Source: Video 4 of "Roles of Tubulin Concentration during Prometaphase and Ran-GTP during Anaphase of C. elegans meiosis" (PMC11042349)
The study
The authors ask how the meiotic spindle assembles without centrosomes in living C. elegans oocytes, testing the Ran pathway and the behaviour of soluble tubulin.

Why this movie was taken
It follows a −1 oocyte (the most mature prophase-arrested oocyte) around germinal vesicle breakdown, in an anaesthetised worm without nocodazole. GFP::TBA-2(T349E) (green, "GFP::unpoly Tub") is a mutant alpha-tubulin that can pair with beta-tubulin but cannot polymerize, so it reports soluble tubulin. mCherry::histone H2b (magenta) marks chromosomes and non-chromosomal histone in the nucleus; the latter is used to judge whether the nuclear envelope is intact. Panels, left to right: merge, histone, tubulin. Spinning disk confocal; the methods give 30 s between images for such movies. No clock or scale bar is visible in the supplied frames.

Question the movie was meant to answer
How is unpolymerizable tubulin distributed between the nuclear region and the cytoplasm over time, and does this change relative to the state of the nuclear envelope?

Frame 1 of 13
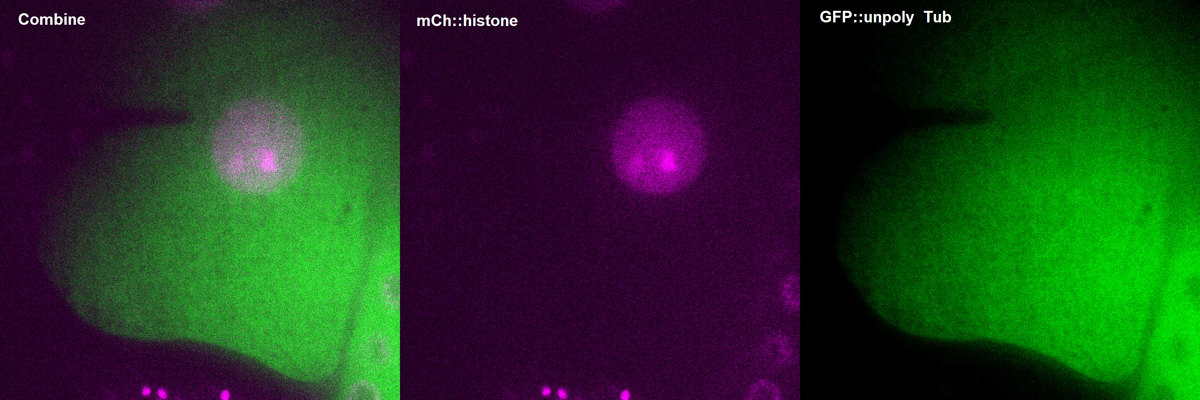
A −1 oocyte, the most mature in its gonad arm, still holds its nucleus (germinal vesicle) in meiotic prophase and is poised for meiotic maturation. In C. elegans, sperm signals trigger maturation, the nuclear envelope breaks down, and microtubules organise around six bivalents into a spindle without centrosomes. Tubulin must therefore reach the chromosomes from a large cytoplasmic pool. An intact envelope normally restricts entry of proteins as large as a tubulin dimer. The T349E α-tubulin cannot join microtubules, so its position reports how soluble tubulin partitions, separately from spindle polymer.

The envelope still holds back histone: free histone H2b fills a round, sharply bounded nucleus, with one bright chromatin mass and a fainter one in this focal plane, probably condensed bivalents. Soluble tubulin spreads diffusely through the cytoplasm without fibres. The nucleus shows neither a clear tubulin void nor a concentration, so strong exclusion is not evident, although out-of-focus cytoplasm could mask a modest deficit. The smooth tubulin gradient across the oocyte may reflect tissue depth, so the nucleus is best compared with adjacent cytoplasm. Compact histone spots outside the oocyte are probably sperm nuclei. The test is whether this tubulin balance shifts before, during or after histone escapes.

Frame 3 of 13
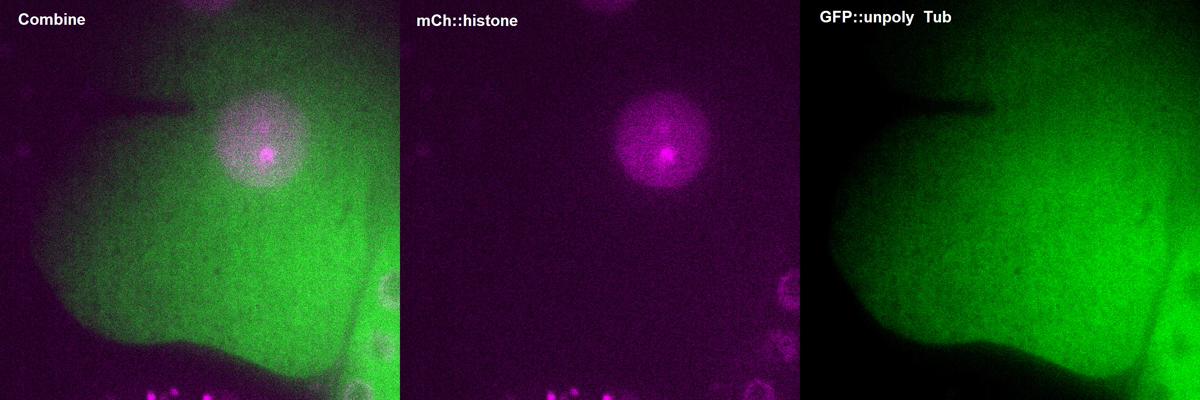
The germinal vesicle remains closed over these two intervals, about a minute if images are 30 s apart. Non-chromosomal histone still fills a round nucleus of unchanged size and falls off abruptly at its border. The nucleoplasm looks slightly fainter and its rim softer than one image earlier, but this is within the variation expected from a focus shift, so it is not evidence of leakage.

The bivalents remain separate bodies within the nucleus: three were briefly in view, and now one bright and one faint one are. Different chromosomes probably passed through the optical section as the nucleus or worm moved; this rapid change does not indicate congression or loss of chromatin.

Soluble tubulin also keeps its balance, with no concentration in the nuclear region and no distinct void against adjacent cytoplasm. So while the envelope retains histone, this oocyte shows no visible nuclear accumulation of tubulin, giving a stable baseline for what follows.

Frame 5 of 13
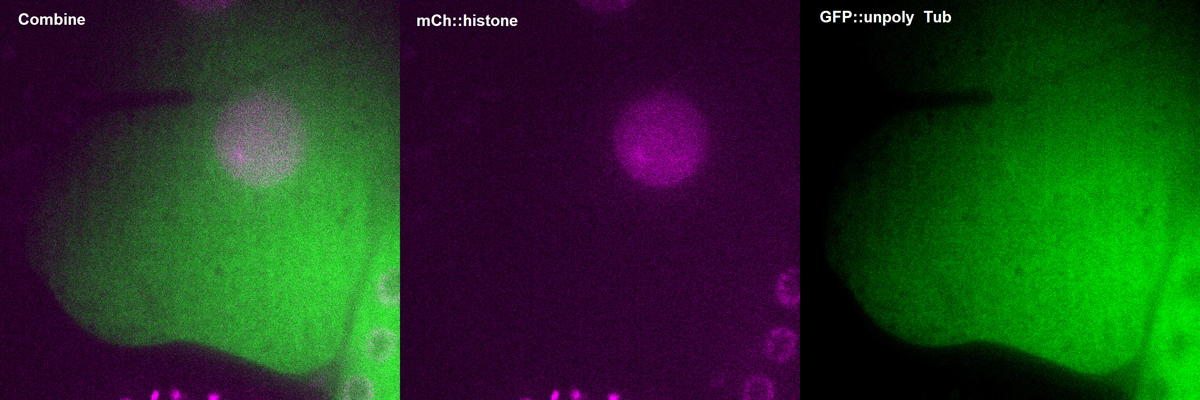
The germinal vesicle still holds its contents, so the oocyte has not visibly begun nuclear envelope breakdown. Free histone H2b fills a round nucleus of unchanged diameter, with no halo spreading into the cytoplasm. Its edge is again slightly soft, but the nucleoplasm has not dimmed, which argues against leakage and supports the focus explanation given earlier.

Two compact bivalents came into view, then both left, leaving only a faint chromatin spot near the nuclear periphery. Whole chromosomes probably moved out of the optical section; nothing here shows decondensation or movement toward a spindle.

Soluble tubulin neither gathers in the nuclear region nor leaves a clear void there. Neighbouring small germ nuclei, probably pachytene with peripheral chromatin, look faintly darker than their tubulin-rich cytoplasm. That hints that exclusion can be detected in this tissue, although their brighter surroundings make it easier to see than in the oocyte. The pre-breakdown baseline therefore continues.

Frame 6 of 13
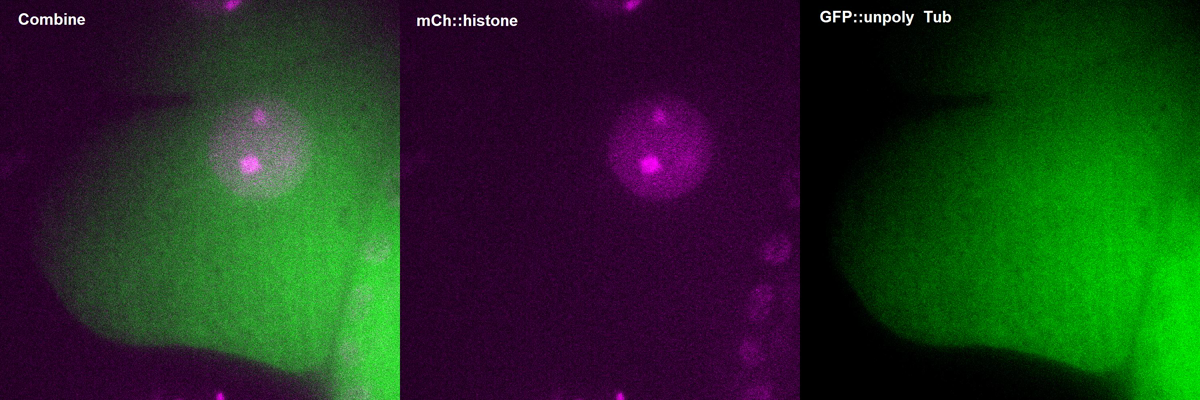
The germinal vesicle still appears closed. Free histone fills a round nucleus with a distinct border, its level stays within the range of the previous images, and the oocyte cytoplasm has not gained histone. The nucleus looks roughly 5% wider. Swelling could contribute, but a different optical section is the likelier cause: cytoplasmic tubulin signal drops by about a tenth in the same image, neighbouring germ nuclei change from chromatin rings to fuller discs, different sperm nuclei come into view, and the membrane between oocyte and gonad softens.

The same shift probably explains why two condensed bivalents now stand out inside the nucleus, with a fainter third body beside them. They remain well apart, so there is no sign of chromosomes gathering for spindle assembly.

Soluble tubulin still passes smoothly across the nuclear region, without enrichment or a clear void. The barrier to histone is therefore visibly intact, and tubulin keeps the balance it has had since the start.

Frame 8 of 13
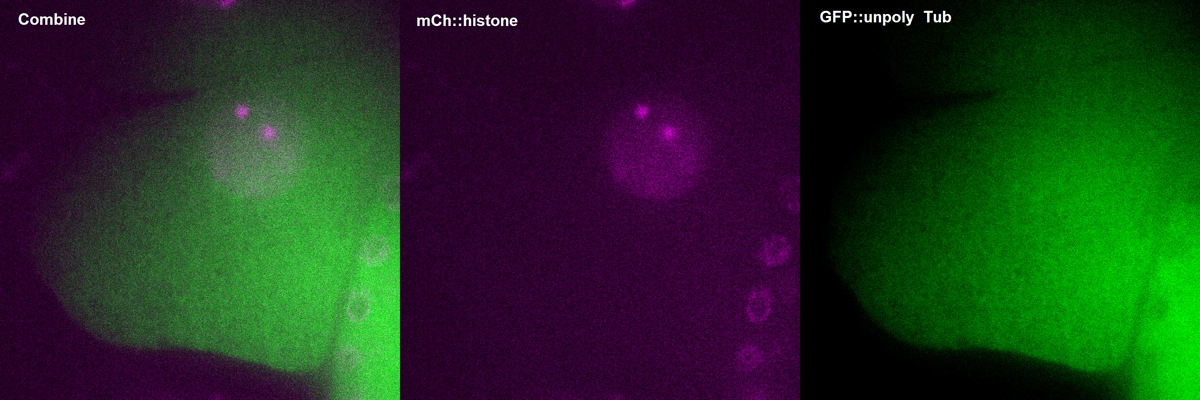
The germinal vesicle has begun to leak: free histone H2b has dimmed over two successive images, by roughly 40% in all, while the rest of the oocyte cytoplasm has become slightly brighter in histone. The neighbouring oocyte and the space outside show no such rise, so histone is probably passing from nucleus to cytoplasm. It makes no halo beside the nucleus because it spreads quickly through a much larger volume. Neighbouring germ nuclei keep their histone signal, which argues against bleaching or general defocus.

The nucleus keeps its width and its border is fainter without becoming clearly broader, so the old nuclear volume is still defined while its barrier fails. The side carrying the two visible bivalents is the dimmer one, but it was already dimmer by a similar proportion when the envelope was closed. It therefore gives no evidence that opening starts there.

The bivalents stay compact. Three were briefly in view and now two are, so their changing spacing does not establish congression.

Soluble tubulin in the nuclear region is at most a few per cent above its surroundings, too little to call accumulation.

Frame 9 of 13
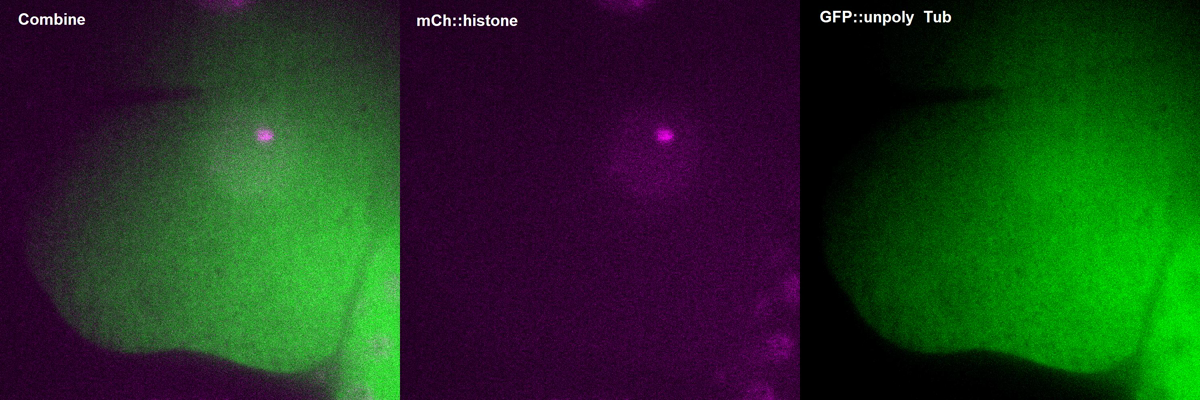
The germinal vesicle has lost its permeability barrier to free histone. Histone H2b has fallen to a faint, ragged-edged haze over the old nuclear area, a larger drop than any earlier fluctuation, while the oocyte cytoplasm has gained a little more. Neighbouring germ nuclei have changed from chromatin rings to blurred discs, so focus has also shifted, but focus alone would not brighten the cytoplasm as the nucleus fades. A bivalent beside the haze stays bright, so the loss mainly affects soluble histone. The remaining haze shows that mixing is incomplete.

Only one compact bivalent is now in view; its partner probably left the optical section, so this does not show congression.

Soluble tubulin is now about a tenth brighter in the nuclear region than the surrounding gradient predicts, beyond the scatter of earlier images. It forms no sharp disc. Accumulation has thus begun while some histone is still leaving. Simple entry and mixing of tubulin would only equalise its concentration, so a lasting excess would need something more: binding inside the region, or more accessible fluid there than in organelle-rich cytoplasm.

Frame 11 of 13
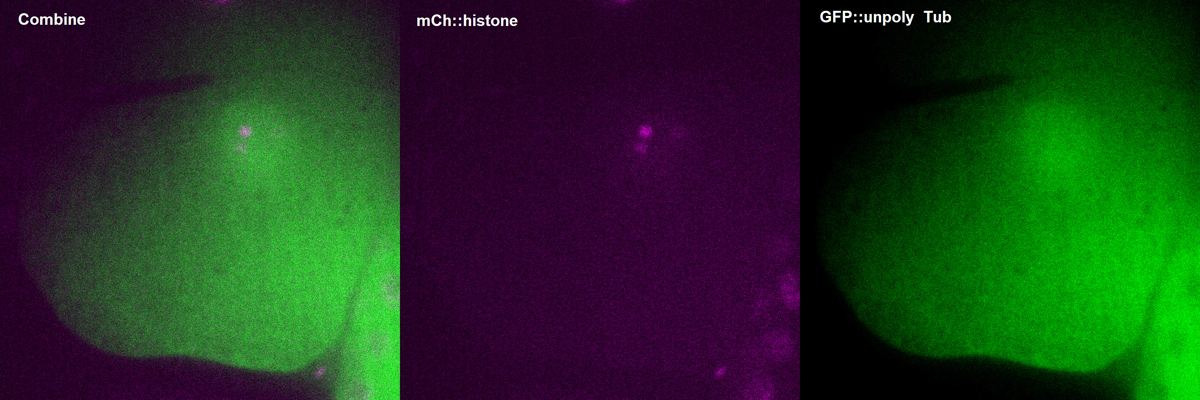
The former nuclear region is now clearly concentrating soluble tubulin, building on the slight excess of the last note while the last free histone disappears. The histone haze falls to near background in one image as the tubulin excess grows to roughly 17%, then it reaches about 30%. The cloud has a soft edge, is somewhat narrower than the old nucleus, and stands out on all but its brightest flank. Histone and tubulin change in opposite directions, so a focus shift cannot easily explain both.

Equilibration would only level the two compartments, so something favours tubulin here. T349E tubulin cannot polymerize and no fibres appear, so the cloud is probably soluble dimer. In C. elegans embryos, tubulin accumulation after envelope breakdown depends on Ran, while free GFP enters without visibly accumulating (PMC9273622), which favours selective retention. But in this study's companion oocyte movie, a GFP fused to an unrelated coiled coil also concentrates in the nuclear volume, inside a persisting ER rim. Around the C. elegans oocyte spindle, ER, mitochondria and yolk are excluded (PMC12495482). Extra fluid volume may therefore explain much of the cloud without tubulin binding; this movie tests neither cause.

Bivalents lie within the cloud: a two-lobed body, then one bright and two fainter ones. They have not visibly formed a spindle array.

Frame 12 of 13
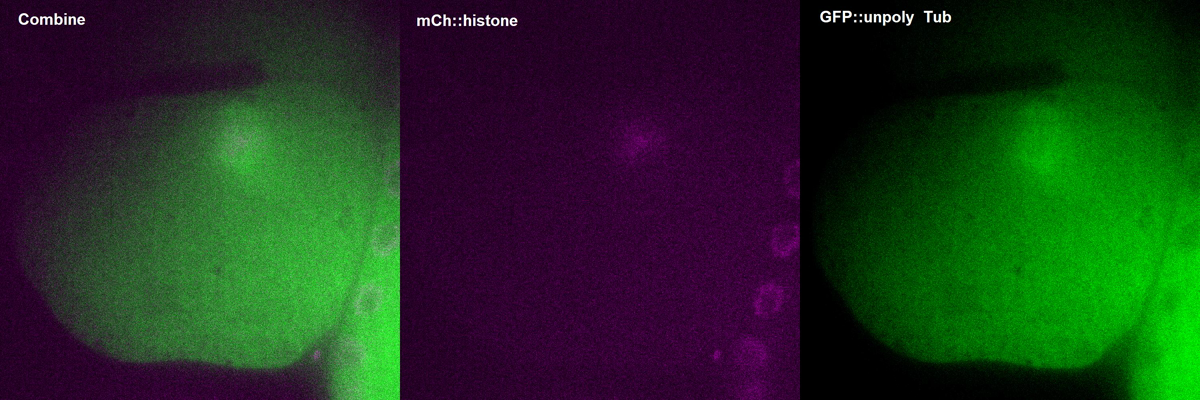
The oocyte now starts to part from the cell behind it, probably the −2 oocyte: the gap between them, stable until the last image, lengthens and widens along the nuclear side. Separation of this kind fits the cell-shape change that accompanies maturation and ovulation, although worm movement could add to it.

The former nuclear region meanwhile holds soluble tubulin at about a third above its surroundings, so enrichment is outlasting the loss of free histone rather than fading as the compartments mix. The cloud stands out on all sides, is narrower in one direction than in the last image, and is centred on the chromatin. The region that excludes organelles may be shrinking or deforming as the cell changes shape, or tubulin partners may be gathering around the chromosomes. A different optical section could also contribute, since the neighbouring germ nuclei again show chromatin rings.

The bivalents are no longer resolved: histone forms one soft patch within the cloud. This is probably out-of-focus chromosomes, perhaps closer together, rather than a return of free histone, because it is smaller than the old nucleus and has no rim. Congression remains unproven. Tubulin shows no fibres, as expected for a mutant that cannot polymerize, so spindle microtubules could be forming unseen.

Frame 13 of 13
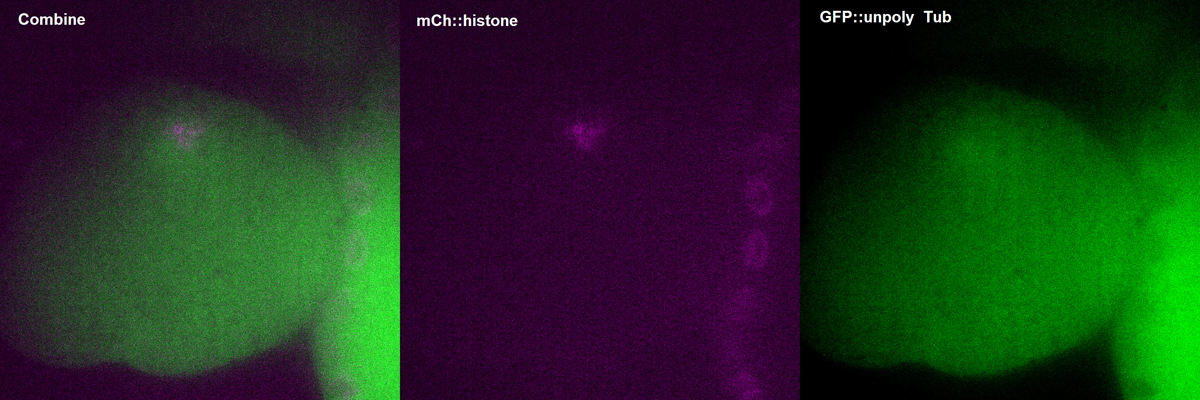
The oocyte has rounded up and largely separated from the cell behind it in this section: the gap that began to open in the last image now curves round toward the neighbouring gonad arm, and the cleft on the opposite flank is deeper. Cortical rearrangement and sheath contraction normally accompany maturation and ovulation and could cause this, with worm movement adding to the shift. The chromatin has moved with the cell by about half an old nuclear diameter.

The bivalents now form one tight cluster, with several small bodies almost touching. This supports last note's reading that the soft patch was out-of-focus chromosomes, and it is the best evidence so far that they are gathering, probably for spindle assembly. Overlap in a single optical section could exaggerate the closeness.

Soluble tubulin remains raised around the cluster, by very roughly a quarter over nearby cytoplasm, although the cloud is fainter to the eye than one image ago. The oocyte as a whole is also dimmer in this section, so the enrichment has persisted and may be little changed; there is no clear sign that it is ending.

Overall, tubulin showed no clear nuclear enrichment while histone was retained, then accumulated as histone escaped. Envelope permeabilization therefore probably permits the enrichment, but what concentrates the tubulin remains untested here.

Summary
A C. elegans oocyte must bring cytoplasmic tubulin to its chromosomes when the germinal vesicle opens, because its spindle forms without centrosomes. Times assume 30 s per image. From 0 to about 2.5 min (frames 1–6), the nucleus retained free histone and soluble tubulin showed neither clear enrichment nor a void there. Histone began to fall at 3 min (frame 7) and had lost roughly 40% by 3.5 min (frame 8), while histone signal rose slightly through the oocyte cytoplasm, so the envelope was leaking. At 4 min (frame 9) a ragged haze remained and soluble tubulin was about 10% above its surroundings in the nuclear region. By 5 min (frame 11) free histone was near background and the tubulin excess had reached about 30%, in a cloud somewhat narrower than the old nucleus. It was more compact at 5.5 min, when the oocyte began to part from the cell behind it. By 6 min (frame 13) the oocyte had rounded, the bivalents were tightly clustered and tubulin was still raised around them. T349E tubulin cannot polymerize, so the cloud represents soluble tubulin; spindle microtubules, if present, were not visible.

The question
The movie answers this partly. While the envelope retained histone (frames 1–6), soluble tubulin was not visibly enriched in the nucleus. Enrichment was at most marginal in early histone loss (frames 7–8), recognisable in frame 9 with some free histone still present, and strongest in frames 11–12. It therefore rises as the barrier fails and keeps growing after nearly all free histone has left. Because it exceeds simple equalisation, something must favour tubulin there. The movie does not establish whether tubulin was partly excluded beforehand, since out-of-focus cytoplasm could hide a deficit. Nor does it show the cause, or how long the enrichment lasts after frame 13. This is one oocyte.

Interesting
1. Tubulin accumulation overlapped histone escape instead of waiting for it to finish (frames 8–10). The same opening may let both proteins cross, with histone diluting outward while tubulin gathers. Confidence is moderate, because the first tubulin rise is small and images are sparse. Volumetric imaging every few seconds, with inert proteins of several sizes and a nucleoporin marker, would order the events.

2. The tubulin cloud first filled much of the old nuclear volume, then narrowed (frames 11–12). In the study's companion movie, a GFP with an unrelated coiled coil also concentrates in the nuclear volume, inside a persisting ER rim that distorts as the oocyte rounds. A shared space that excludes organelles could thus explain much of the cloud without tubulin binding. In C. elegans embryos, however, tubulin accumulation needs Ran and free GFP does not visibly accumulate (PMC9273622). Confidence is moderate for a shared mechanism and low for narrowing. Imaging T349E tubulin and the unrelated reporter in one oocyte with an ER marker, with and without Ran, would show any tubulin-specific part; FRAP would measure binding.

3. The oocyte separated and rounded up as its bivalents clustered, about a minute after the cloud became clear (frames 11–13). One maturation signal might coordinate cortex and chromosomes. Confidence is moderate for the shape change, which the companion oocyte also shows, and low for the link: the worm may have moved, and clustering could be projection overlap. Three-dimensional tracking with cortical and sheath markers in many oocytes would test it.

